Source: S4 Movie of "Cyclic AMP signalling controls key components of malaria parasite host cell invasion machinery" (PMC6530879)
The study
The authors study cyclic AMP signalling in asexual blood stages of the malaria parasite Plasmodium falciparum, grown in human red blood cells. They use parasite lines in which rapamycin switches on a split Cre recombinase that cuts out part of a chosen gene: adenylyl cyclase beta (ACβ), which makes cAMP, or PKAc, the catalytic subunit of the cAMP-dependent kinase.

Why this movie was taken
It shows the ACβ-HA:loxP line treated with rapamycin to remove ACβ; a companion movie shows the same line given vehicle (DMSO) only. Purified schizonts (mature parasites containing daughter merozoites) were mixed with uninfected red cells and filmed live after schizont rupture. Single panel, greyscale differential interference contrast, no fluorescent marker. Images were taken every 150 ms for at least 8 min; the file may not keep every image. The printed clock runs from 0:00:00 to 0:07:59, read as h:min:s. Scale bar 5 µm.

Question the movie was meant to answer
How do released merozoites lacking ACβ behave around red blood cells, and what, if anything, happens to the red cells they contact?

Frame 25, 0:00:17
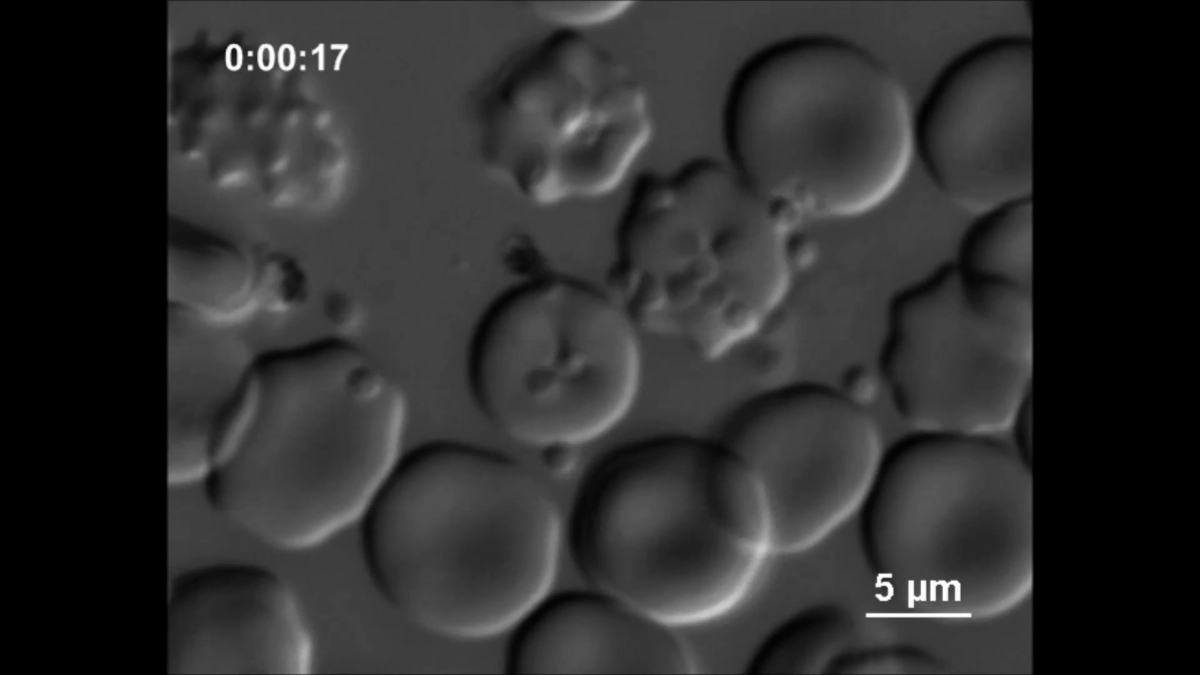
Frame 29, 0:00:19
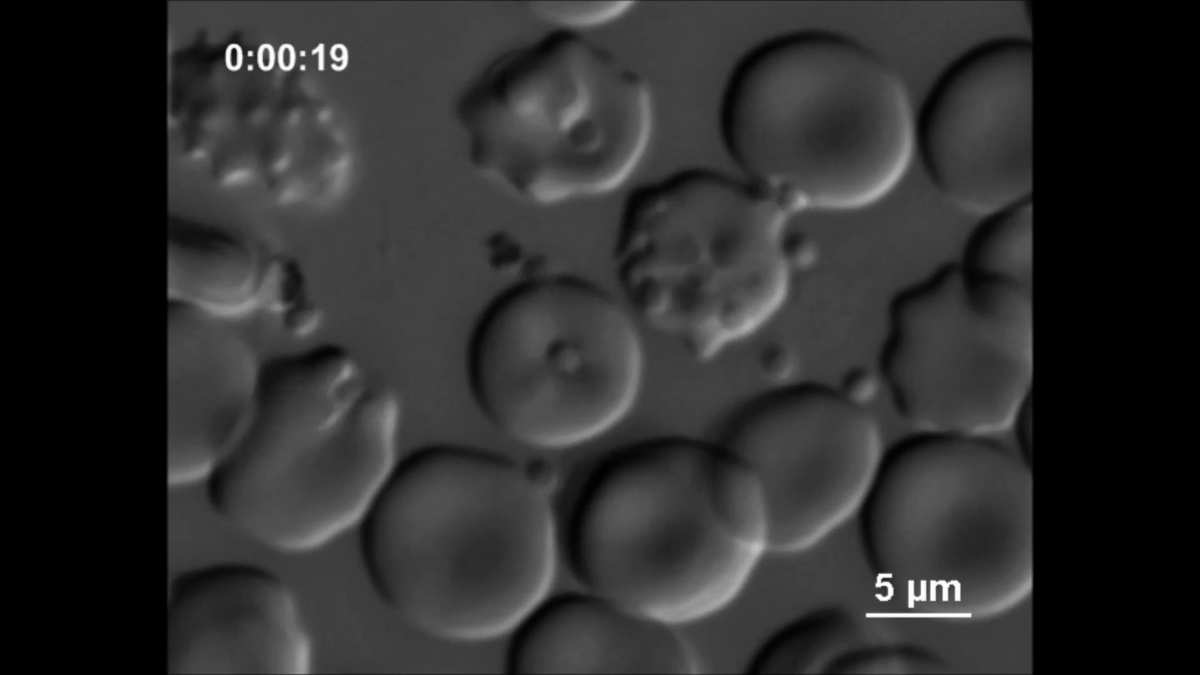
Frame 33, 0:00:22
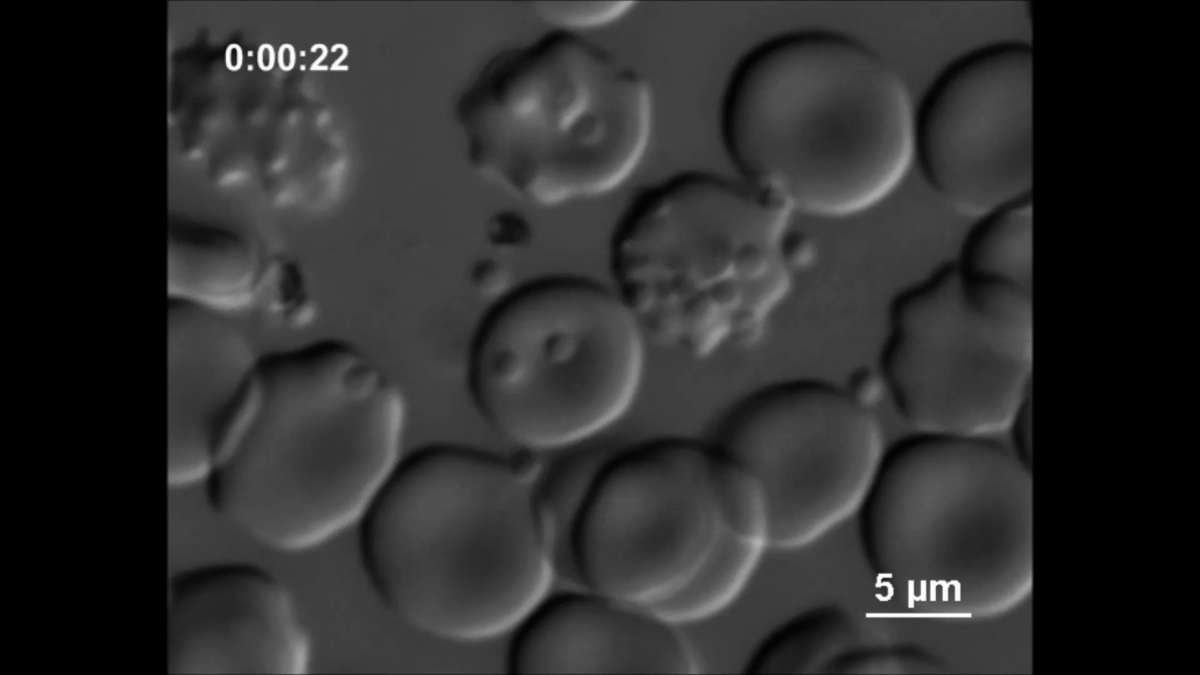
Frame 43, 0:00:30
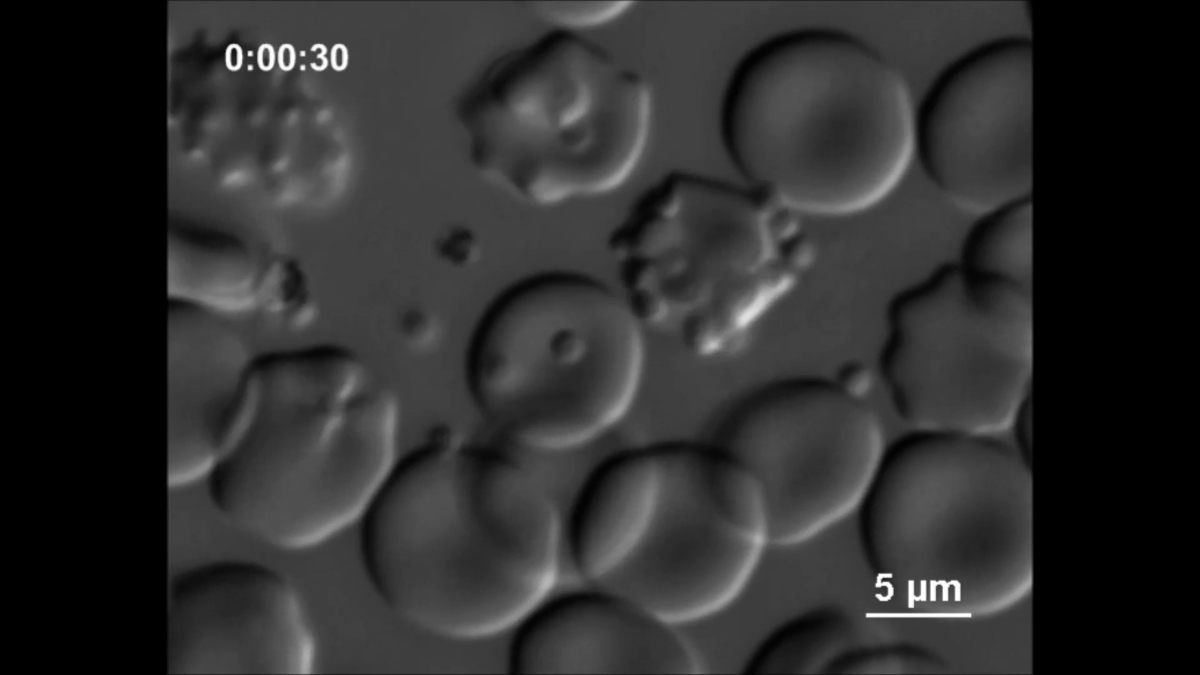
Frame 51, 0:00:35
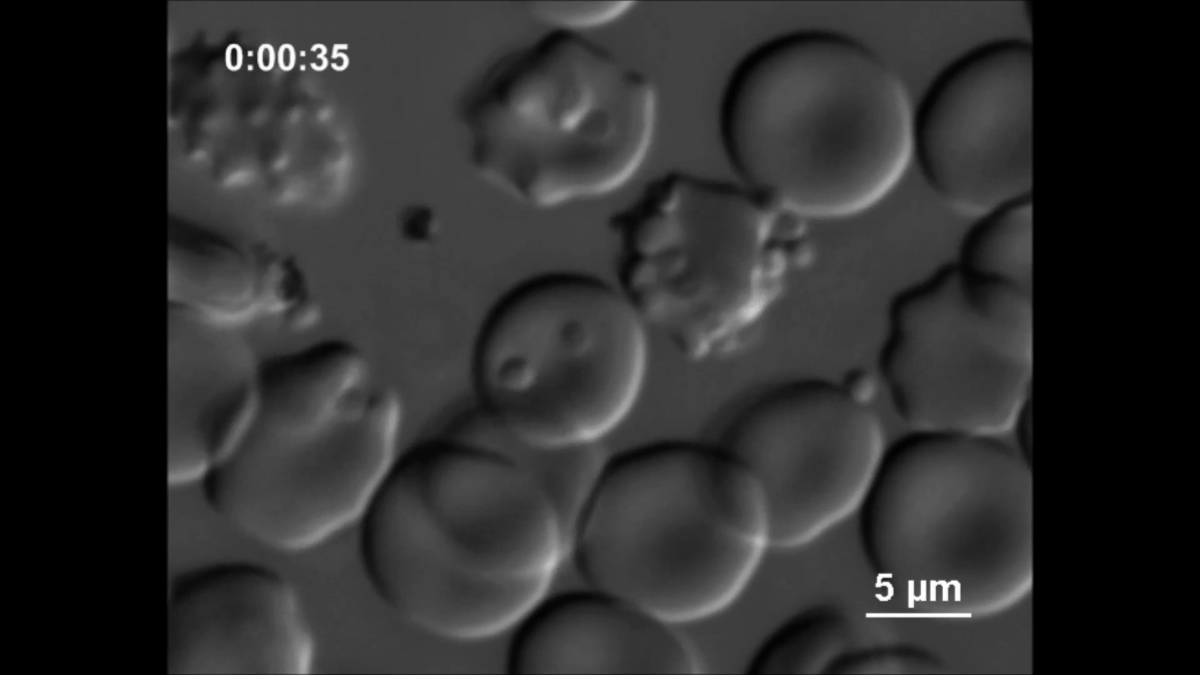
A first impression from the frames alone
One merozoite pulls in repeated, escalating bouts before its host switches from elastic rebound to lasting crenation. Seen: the merozoite creases the host at about 17-20 s, the cell springs back, the pull resumes at 24-35 s, the cell springs back again, and a third bout from about 38 s grows into collapse (48-54 s) and a crumpled echinocyte (61-68 s). Established: normal invasion usually has one deformation phase, then a pause and entry. Inference: without ACβ the parasite may re-cycle the pre-commitment step because the next step fails. The lasting host response may need a later, separate trigger such as rhoptry discharge, a permeability breach or a cumulative threshold.

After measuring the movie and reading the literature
Malaria parasite tugs red cell in rounds
In one filmed encounter, a malaria parasite lacking the enzyme ACβ tugged a red blood cell in three rounds of increasing strength before the cell shrivelled for good; repeated tugging is already known, and whether losing ACβ changes it cannot be told from this film.

The test that would decide the interpretation, bouts per followed merozoite with and without ACβ, could not be run. What follows rests on one merozoite on one red cell.

What is seen. In the ACβ-null movie a merozoite settles on the upper-right edge of the left-hand red cell at about 14-17 s. It creases the cell at 18-20 s and the cell springs back by 23 s. It pulls again from 24 to 33 s and the cell partly recovers. A third pull starts at 38 s, folds the whole cell by 51-55 s and passes into crenation without recovery. Peaks of shape change are 4.9, 6.2 and 10.5, with troughs of 1.4 and 3.6 from a start near 1.2; an untouched cell stays at or below 1.4. Rebound is full after only one of two bouts, and the later bouts contain smaller dips. One refractile body stays at the crease focus, but others drift by.

Does it depend on ACβ? I looked closely at six red cells in the two DMSO movies. Three showed repeated waves. In one of them, at the upper right of S5, one followed body probably made two, but a second merozoite gripped the same cell and the fold did not fully relax. In the S5 middle cell two waves are clear, but the merozoite cannot be followed between them. One S5 merozoite sat without bouts until the authors' arrow. None repeated the three-bout pattern with rebound. The controls therefore neither match nor exclude the mutant.

Published work favours an ordinary reading. Deformation in normal parasites 'can occur in multiple waves'. Merozoites blocked at PfRh5, PTRAMP or CSS repeat their pulling, so re-cycling after a failed step is itself known. Those are described without echinocytosis, however, whereas this host crenates, and the source authors place the ACβ/PKA block later, after junction formation.

A separate trigger for crenation fits what is known: blocking the motor stops strong pulling yet leaves echinocytosis, and blocking PfRh5 does the reverse. Two strongly folded hosts also recovered. Rhoptry discharge and permeability were not imaged. A passing red cell overlaps the collapse in time, but its other neighbours stay smooth.

The paper counts deforming merozoites and echinocytosis per rupture, not bouts (Fig 5A); S3 Fig is fixed material.

Conclusion. A real, well-resolved case of a known behaviour. Any effect of ACβ on the number of bouts or the time to crenation is open, and could be counted from the original 150 ms recordings.

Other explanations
1. Loss of ACβ makes the merozoite re-cycle the step (about 20%). For: no DMSO merozoite here repeated it fully; blocks at PfRh5, PTRAMP or CSS lengthen deformation with repeated rounds. Against: multi-wave deformation is reported in normal parasites; those earlier blocks are described without echinocytosis, whereas this host crenates; the source paper puts the ACβ/PKA block after junction formation. 
2. Different merozoites made successive bouts (about 10%). For: a faint merozoite overlaps at frame 53. Against: the same body at the crease focus. 
3. A floating red cell passing the right edge from about 30 s caused the collapse (about 5%). For: timing overlaps bout 3. Against: it slides over neighbours that stay smooth, and creases radiate from the merozoite. 
Separate question, trigger of crenation: strong folding is not sufficient in 2 of 2 recovering hosts (S4 upper-left cell, 13.0 near 11 s then relaxed, though already spiky; S5 middle cell, checks, which crenated only much later). Published work separates pulling from echinocytosis. Cumulative damage and discrete discharge cannot be separated here. 
Drift, focus, display scaling: excluded by the untouched cell.

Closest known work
Nearest: PMC9712106 (2022; passages opened): merozoites lacking PfRh5, PTRAMP or CSS go through rounds of rising and falling contact, sometimes below threshold, in repeated attempts; longer total deformation time. Same: repeated bouts in an invasion-blocked mutant. Differs: described without echinocytosis, no ACβ. 
PMC4344246 (Weiss 2015; passages opened): deformation 'can occur in multiple waves'; with AMA1-RON2 blocked, normal deformation then echinocytosis, often long-lasting. Same outcome; no bout timing. 
PMC7644091 (Blake 2020; passages opened): failed entries with deformation and echinocytosis; scores only the final deformation. 
Left as new: only that one ACβ-null merozoite shows the bouts and its host then crenates.

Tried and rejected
My first draft called the S5 middle cell a secure DMSO repeat by one merozoite; closer viewing lost the identity, so that is withdrawn. S3 left cell: repeated waves, several merozoites; S3 arrowed cell: one crease (frames 37-41) with a second merozoite present; S3 lower cell: early creasing, then merozoites sit without bouts. First S4 control region was misplaced and replaced; the S3 and S5 untouched-cell masks were also badly placed and are not used. S6 is about 2.9 s per frame and crowded. Displacement read by eye.

